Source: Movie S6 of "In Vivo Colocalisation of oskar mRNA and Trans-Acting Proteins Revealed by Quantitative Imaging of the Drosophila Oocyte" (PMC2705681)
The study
The authors inject molecular beacons (probes that fluoresce when bound to their target RNA) into living Drosophila egg chambers to follow native oskar mRNA. They track the particles with their QUIA software and test what trans-acting proteins such as Staufen do in oskar transport. In wild type, oskar mRNA is made in nurse cells, enters the oocyte through ring canals and localises at the posterior.

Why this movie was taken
It follows oskar mRNA in a stage 7-10 egg chamber mutant for Staufen. The fluorescent signal is oskar mRNA bound by a beacon cocktail (dye, TMR or Cy5, not stated for this movie), injected into a nurse cell or the oocyte (which one is unsure). Spinning-disk confocal. After a title card, there appear to be two side-by-side panels: fluorescence at left, QUIA tracks at right. Yellow tracks are drawn only for particles displaced at least 2.5 µm. The related figure gives about 50 min of imaging; frame interval, scale and orientation are not stated for the movie.

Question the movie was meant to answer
Without functional Staufen, how do oskar mRNA particles move, and where in the oocyte do they go?

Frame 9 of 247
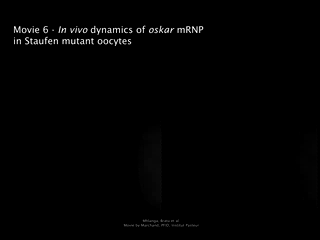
The egg chamber joins nurse cells to one oocyte, wrapped in follicle cells. Nurse cells transcribe oskar and package it into mRNPs, which enter the oocyte through ring canals. Other work indicates that dynein drives this import, and that kinesin-1 then carries oskar along a weakly biased microtubule network, with slightly more plus ends pointing to the posterior. Many short runs in varied directions therefore add up to a net posterior drift, and oskar anchored there is translated to specify the germ plasm and abdomen. Staufen, a double-stranded RNA-binding protein, joins these mRNPs and is needed for posterior localisation. In staufen mutants most oskar stays near the oocyte's anterior; in one live study with another label, the particles that escaped ran about four times less often, at normal speed and with a normal posterior bias (PMC2585615). The beacons can now test whether the mutant particles stop moving, move more slowly or less often, or move without the right bias.

At this point the movie is still fading in from its title, so the faintness says nothing about oskar abundance. The beacon signal fills a rounded region cut off by the panel edge. As the brightest pool it is probably the injected cell, and a nurse cell is likelier than the oocyte: in the paper's wild-type movie a bright nurse cell likewise sits at the cut edge, beside a much dimmer oocyte. No single mRNP, posterior crescent or track can be made out yet, so neither motion nor localisation can be judged.

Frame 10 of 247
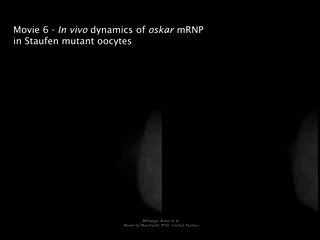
The oskar signal has not detectably risen or moved: the whole compartment brightens because the movie is still fading in. The clearer view does show that the beacon-bearing cytoplasm ends sharply at a curved margin, as expected if a plasma membrane holds most of the injected probe inside one cell, probably a nurse cell. A much fainter haze lies beyond part of that margin. It could be out-of-focus light, follicle-cell background, or the neighbouring germline cell sharing cytoplasm through a ring canal; this frame cannot separate these.

Inside, the signal is fairly even, with no particle or bright rim along the margin. If this is a nurse cell, the absence of a crescent here says nothing about Staufen, because oskar localises in the oocyte. The diffuse glow probably mixes unresolved mRNPs with residual fluorescence from unbound beacons. No particle run or track is visible yet.

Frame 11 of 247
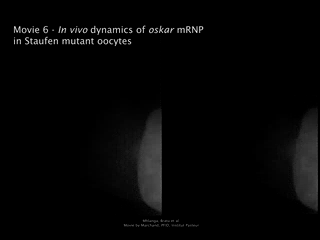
The oskar mRNPs show no detectable movement over this interval. Both compartments brighten together with the fade-in, so this is not new RNA arriving or more beacon binding. The curved boundary stays in place, consistent with a membrane separating two pools of very different beacon content.

The dim side now extends well beyond that boundary, wider than a follicle-cell layer is likely to be, and fades gradually with distance. Follicle background alone therefore looks less likely. A neighbouring germline cell, receiving a little probe and RNA through a ring canal, is a better guess, although scattered light from the bright cell could give a similar gradient.

If the bright cell is the injected nurse cell, this dim neighbour may be the oocyte, and only there could a missing crescent say anything about Staufen. Its far end is still dark, so that cannot be judged. No runs or tracks are visible yet.

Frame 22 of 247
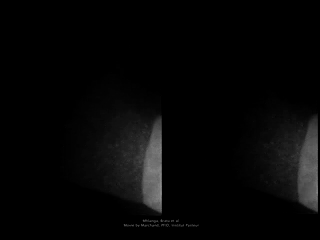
Oskar mRNPs are now visible as separate particles in the dim cell, densest beside its boundary with the bright one and thinning out with distance. Scattered light could give a smooth gradient but not these puncta, so this is probably a second germline cell containing beacon-bound oskar. Its oblique edge meets the bright cell's margin, as expected of neighbours in one egg chamber. My best guess is the oocyte, with the bright nurse cell at its anterior and oskar entering through ring canals. If so, import and particle assembly do not strictly require Staufen, and the mRNPs seen so far are mostly anterior.

The puncta become clearer gradually rather than arriving as a front. The title fade-in is over early in the interval, yet the bright cell brightens by about half and the cytoplasm next to it in the presumed oocyte doubles, rising in steps with each recorded image. The signal is therefore rising in the recording itself. Probe spreading through the cells and binding oskar already present would fit, as would a focus or display change; the boundary also shifts slightly, so I cannot call this new entry. A few puncta also appear in the bright cell, where diffuse probe may hide others. No particle can be followed confidently, and no track is drawn.

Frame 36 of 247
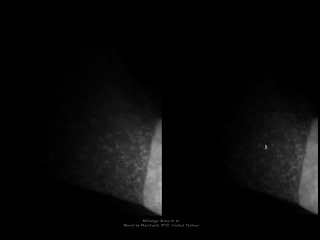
The presumed oocyte now holds more visible oskar mRNPs: its puncta are brighter and coarser, reach further from the bright cell, and remain densest at the shared boundary. The bright cell brightens much less, so fade-in alone is a poor explanation. Staufen-independent import of beacon-bound oskar would fit, but so would beacons binding RNA already present or a focus change. The boundary straightens and recedes toward the bright cell, which favours some drift or change of cell shape.

Near the boundary, some signal joins into a mesh around dark patches, probably cytoplasm squeezed between yolk granules or vesicles that exclude the RNA.

The first track appears in the oocyte interior and lengthens into a short, curved path roughly parallel to the boundary. At least one mutant mRNP therefore moves far enough to qualify, but makes little headway away from the presumed anterior. One track cannot reveal a bias or separate motor-driven motion from flow.

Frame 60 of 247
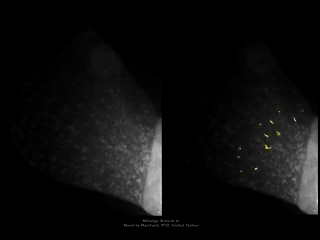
Beacon-bound oskar now reaches most of the presumed oocyte, including the rounded end far from the bright cell, but remains densest at their shared boundary and forms no crescent at the far margin. The bright cell changes little, so beacon spread, continued import and binding to RNA already present could all contribute.

A smooth, round body free of puncta gradually appears against the oblique margin. It is probably the oocyte nucleus, filling with unbound beacon, as such probes often enter nuclei. At these stages the nucleus sits at the anterior-dorsal corner, so this supports placing the anterior along this side and the posterior at the rounded end.

Around ten mutant mRNPs now have tracks, all short and variously oriented; the earliest bends and extends back toward the presumed anterior. Motion thus persists without full Staufen function, with no obvious posterior bias yet. The tracks seem to stay drawn, so their growing number need not mean rising motility, and crowding may hide runs near the boundary.

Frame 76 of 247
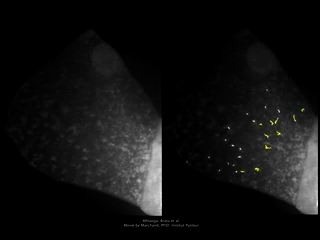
Without full Staufen function, oskar mRNPs now qualify as movers deeper into the oocyte: tracks roughly double, to more than twenty, and many new ones begin in the half nearer the rounded, presumed posterior end. Most are still dots or short dashes. Those that lengthen point in different directions, and one folds back on itself, while several central tracks stop growing. This fits brief runs without an obvious posterior bias, although only qualifying particles are drawn, so the immobile fraction is unknown.

Puncta also become clearer along the far margin but remain scattered, forming no crescent, while oskar stays densest beside the presumed nurse cell.

Some oskar signal lines up in a file running obliquely inward from this dense zone, clearest midway through the interval and then more broken. It could mark mRNPs along a microtubule bundle or in a cytoplasmic channel between yolk granules; without tracks along it, it is not evidence of directed transport. The smooth round body's sharper outline strengthens its reading as the oocyte nucleus.

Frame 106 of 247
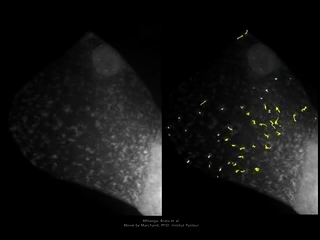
Mutant oskar mRNPs now move across most of the oocyte. Tracks roughly double to more than forty, with new ones near the rounded, presumed posterior end and toward the nucleus. Several earlier dots stretch into short, often bent paths, while many older paths near the anterior barely grow. The track lines look varied, but the puncta in the rounded half do share a slow motion: nearly all creep away from that end, by about 5% of the nucleus's diameter, while the nucleus scarcely moves. This is the wrong direction for posterior delivery, and its uniformity suggests slow flow or deformation of the cytoplasm beneath whatever brief runs occur. Two tracks stand out: a fairly straight one in the far half that forms quickly, as a motor-driven run might, and another extending along the edge at the corner beyond the nucleus. The latter could be a cortical mRNP, but also a follicle-cell particle or shifting tissue.

oskar puncta become more distinct toward the far cortex, including along its margin, yet stay scattered rather than forming a crescent; the densest pool remains beside the presumed nurse cell. Particles thus lie in the posterior region, but accumulation there looks poor so far. The shared boundary blurs as the nucleus brightens, so a focus change may explain part of the gain. The oblique file of signal has broken up, weakening the idea of a stable transport route.

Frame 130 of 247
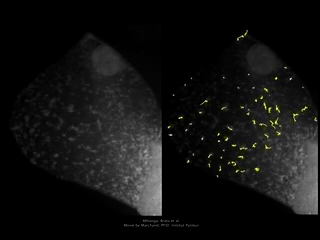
The staufen-mutant oocyte keeps its oskar mRNPs moving locally without concentrating them at the presumed posterior. Tracks rise from over forty to roughly sixty, with new ones near the nucleus and along the far cortex on its side. Of the few near the rounded end that lengthen from dots into dashes, most extend away from that end. The puncta there do the same, nearly all shifting toward the anterior by about another 5% of the nucleus's diameter while the nucleus stays put. Slow cytoplasmic flow or deformation explains such a shared shift better than independent motor runs, though brief runs may be superimposed. Most central paths barely grow; paths may also stop because particles leave focus or the software loses them.

Puncta remain along the far margin as separate clumps rather than a crescent, so presence in this region does not appear to be enough for stable accumulation. The densest pool stays beside the presumed nurse cell. That cell dims by about a fifth and the adjacent oocyte pool by somewhat less, while the nucleus holds its brightness and the shared border blurs further; a focus change or uneven bleaching is likelier than loss of RNA.

A short, straight streak of oskar signal persists mid-oocyte, perhaps mRNPs aligned on a microtubule bundle. It barely moves, so it is not evidence of transport.

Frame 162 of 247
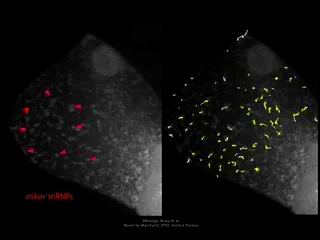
The mutant oocyte adds fewer than ten new oskar tracks, and most existing paths hardly lengthen. The new ones include a dot on the edge toward the nuclear corner, and puncta in the rounded half creep slightly further toward the anterior. So oskar mRNPs still make short local excursions without any visible posterior drift. Only the first half of the interval shows motion: from then on playback is held on a still image while the authors' markers appear, so this stillness says nothing about whether transport stops.

The authors now label selected puncta as oskar mRNPs, supporting that reading of the particles. Some lie near the rounded end and others mid-oocyte, so oskar is present in both regions as separate particles. The marked posterior-side puncta form no crescent, and the densest pool remains beside the presumed nurse cell. Poor anchoring or too little biased delivery could each explain this. The short mid-oocyte streak keeps its place while images are still advancing, too briefly to tell mRNPs held on a filament from mRNPs that are merely slow.

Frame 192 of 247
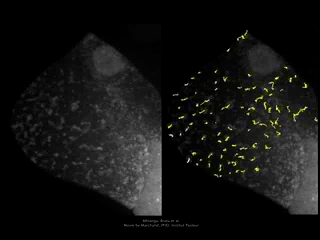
The mutant oocyte's oskar mRNPs move again once the authors' markers have faded and the held image is released. Tracks multiply late in the interval, mainly in the rounded half and between the nucleus and the far cortex, while most central paths hardly change. Much of the apparent quickening comes from playback, which now shows a new recorded image in every frame instead of every second one; per recorded image, track growth rises only modestly.

Several tracks near the rounded end now lie along a similar oblique axis, and those that lengthen almost all extend away from that end, toward the nuclear side. The puncta there share this motion, about 5% of the nucleus's diameter, and the nucleus now shifts slightly too. Slow flow or deformation of the oocyte therefore probably contributes much of the alignment, with microtubule-guided runs possible on top. The oocyte outline also moves slightly inward at this end.

Puncta in this half become coarser and clearer, probably partly through focus, yet they remain dispersed without forming a posterior crescent. Local mobility is still not producing visible accumulation.

The short mid-oocyte streak loses its straight line and draws into a compact clump. This fits several mRNPs in deformable cytoplasm, or partly leaving focus, better than a rigid transport route.

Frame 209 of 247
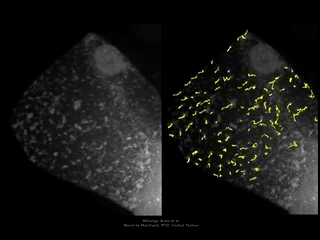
Staufen-mutant oskar mRNPs in the rounded half move together, away from the presumed posterior end and toward the nuclear side. Tracks there lengthen and multiply on the nucleus side, including along the cortex, and nearly all of those that lengthen extend in this direction. The puncta share the motion, by about 7% of the nucleus's diameter, and the nucleus shifts nearly as far. Near the opposite cortex the puncta move less and many tracks lie at a different angle, so the whole egg chamber is not simply sliding; slow cytoplasmic flow or tissue deformation fits better, though cortical microtubules could guide some runs. The shared direction is the reverse of what posterior delivery needs.

An mRNP in the dense pool beside the presumed nurse cell also gains a track, which appears as a short path and soon folds into a V. At least one particle there moves, but does not keep its heading, consistent with the crowded pool hiding other motion from the software.

Puncta sharpen throughout the oocyte, including fine ones around the nucleus, probably partly through focus. Those at the rounded end remain separate clumps, with no posterior crescent.

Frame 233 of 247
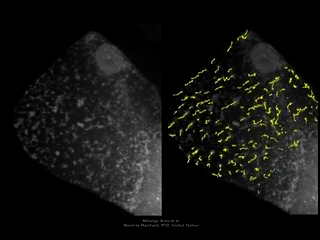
The staufen-mutant oocyte continues to shift many of its oskar mRNPs together, gradually, away from the rounded, presumed posterior end and toward the nuclear side. A large mid-oocyte clump and several puncta near the rounded end move this way, now including those by the cortex opposite the nucleus, while the cortex at the rounded end retreats slightly and the nucleus moves less. Nearly all tracks that lengthen in the rounded half extend in the same direction, so the shared displacement probably contributes much of their alignment. Per recorded image it is no faster than much earlier, which points to a slow, lasting flow or deformation rather than a late burst of transport. Because the nucleus, clumps and cortex shift by different amounts, uniform drift fits less well, and motor-driven runs may be superimposed.

A few tracks also appear at the edge of the dense pool beside the presumed nurse cell, so particles there are not wholly immobile. Some puncta within it outline a round dark patch, probably a yolk granule or vesicle excluding RNA.

oskar still forms no posterior crescent, and the densest pool remains anterior; the collective shift carries particles the wrong way for posterior accumulation. Playback is held on one image at the very end, so that last stillness is not biological.

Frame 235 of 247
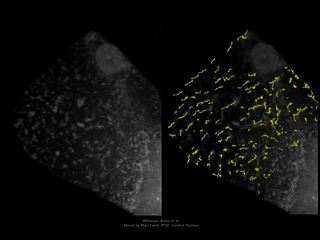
The staufen-mutant oocyte cannot be followed further: the movie holds its last recorded image and fades it out, so the oskar mRNPs, nucleus, cortex and tracks necessarily keep their places. The dimming of the oocyte, the presumed nurse cell and the drawn tracks alike is this fade, not RNA loss or beacon release, and the stillness does not mean that transport has stopped.

The arrangement left at the end is therefore the one to interpret: oskar is densest beside the presumed nurse cell, with separate particles across the oocyte and at the rounded end, but no posterior crescent. In the paper's wild-type movie, by contrast, a posterior crest is visible from the start and bright within about six minutes. Loss of Staufen function thus leaves particles present and mobile in the presumed posterior region, yet not building up there. The tracks probably overstate independent motility: in the rounded half, the slow shared shift summed over the movie comes to more than a quarter of the nucleus's diameter, about as long as typical tracks there, so it could carry particles past the 2.5 µm cutoff. Retention at the anterior, weak directional bias and poor anchoring all remain possible, and this movie alone cannot tell whether speed or run frequency is reduced.

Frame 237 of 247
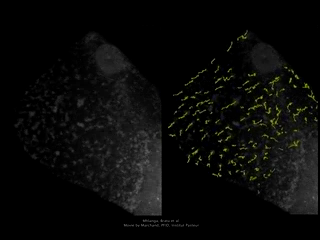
The staufen-mutant oocyte is still shown as one held image, so the unchanged positions of its oskar mRNPs, nucleus, cortex and tracks carry no information about what happens next. The oocyte, the presumed nurse cell and the drawn tracks all dim further as the movie fades out. The finest puncta are lost from view first because they were weakest, so this does not indicate that mRNPs are coming apart or that oskar is degrading.

The larger clumps at the rounded, presumed posterior end are still separate, and the dense pool beside the presumed nurse cell still gives the strongest particle signal in the oocyte, though unbound probe may add to it. These frames therefore add no evidence about transport, and do not help decide between weak directional bias and poor anchoring as the cause of the missing posterior crescent.

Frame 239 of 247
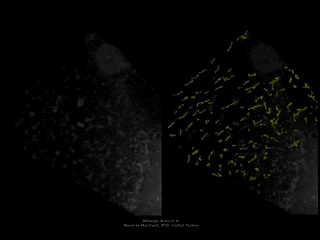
The staufen-mutant oocyte remains a single held image, with its oskar mRNPs, nucleus, boundary with the presumed nurse cell and tracks all fixed in place. All signals keep dimming with the fade-out, so neither RNA loss nor a halt in transport can be inferred.

What remains visible is a difference in particle texture, with separate, coarse clumps of oskar in the rounded half and a fine, crowded mesh beside the presumed nurse cell. Larger mRNP assemblies, or mRNPs gathered in spaces between yolk granules, could produce the coarse clumps, though focus may contribute. The anterior pool's brightness may include unbound probe and does not measure total RNA. The lack of a posterior crescent does not depend on that comparison, and still fits either weak directional bias or poor anchoring.

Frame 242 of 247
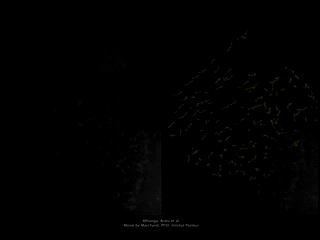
The staufen-mutant oocyte ends as a nearly black held image, so the fixed positions of the remaining oskar clumps, the nucleus and the border with the presumed nurse cell say nothing about its biology. All signals dim together as the movie fades out, so the loss of most puncta at the rounded, presumed posterior end is not particles leaving or RNA degrading.

The last beacon signals to survive are the presumed nurse cell, the oocyte cytoplasm along its border, a few mid-oocyte clumps and a trace of the nucleus. This agrees with the anterior-weighted signal seen at full brightness, though unbound probe probably contributes, especially in the nurse cell and nucleus. No posterior band outlasts the scattered puncta, as a strong crescent might have done, but this adds little to the earlier, brighter views and does not separate weak directional bias from poor anchoring.

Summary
Nurse cells make oskar mRNA and pass it as mRNPs through ring canals to the oocyte. Other work shows that kinesin-1 on a weakly biased microtubule network, with Staufen, then builds a posterior pool. Times are frame numbers, because the real interval is unknown (the related figure spans about 50 min). After the fade-in (frames 9–12), signal kept rising and oskar mRNPs appeared in the presumed oocyte beside a bright cell, probably an injected nurse cell (22–36). By frame 60 signal reached most of the oocyte, and a round body, probably its nucleus, became visible. Tracks rose from one (36) to about sixty (130), mostly short and bent. From about frame 76 particles in the rounded, presumed posterior half also crept together toward the anterior, later toward the nuclear side. Playback was held from 148 to 177, apart from one change of image near 162, and then ran twice as fast, so the later surge of tracks (178–227) is partly apparent. No posterior crescent formed before the last image was held (228) and faded (232–242).

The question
The movie answers this partly. Without functional Staufen, oskar mRNPs still move, mostly along short paths with no visible posterior bias. In the rounded half nearly all share a slow shift away from the presumed posterior (76–227), about as long in total as typical tracks there, so many tracks probably record flow or deformation rather than motor runs. Particles lie throughout the oocyte, including the presumed posterior, but stay scattered there and are densest beside the presumed nurse cell (130, 227). The paper's wild-type movie S2, in contrast, shows a posterior crest from the start, bright within about six minutes. So Staufen loss seems to spare some movement while preventing visible posterior accumulation. The movie cannot separate anterior retention, weak bias and poor anchoring, or show whether speed or run frequency falls: there is no time or scale, only particles displaced at least 2.5 µm are drawn, and polarity is inferred. Other studies disagree on bias: live mutant particles ran about four times less often with normal bias (PMC2585615), whereas in extracts Staufen depletion removed the plus-end bias (PMC10202831).

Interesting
First, particles in the rounded half shifted together at a fairly steady rate per recorded image (76–227), while the nucleus hardly moved until after 178. This could be cytoplasmic flow or deformation, perhaps from injection or drying. I am fairly sure of the shift, but not its cause. Tracking yolk granules alongside oskar, then subtracting their motion, would test it.

Second, oskar clumps were coarse and separate in the rounded half but formed a fine mesh beside the presumed nurse cell (130–227). mRNPs might merge as they spread, or gather between yolk granules; focus also matters, so my confidence is moderate. Single-molecule FISH through the depth, with yolk labelled, in mutant and wild type would distinguish these.

Third, the presumed nucleus grew brighter, also relative to the cytoplasm next to it (60–192). The authors' wild-type movie S2 labels a similarly placed, brightening body as the oocyte nucleus, so this is probably not a Staufen effect. Unbound beacon entering it is likelier than nuclear oskar, but focus could contribute. A non-targeting beacon would test it.

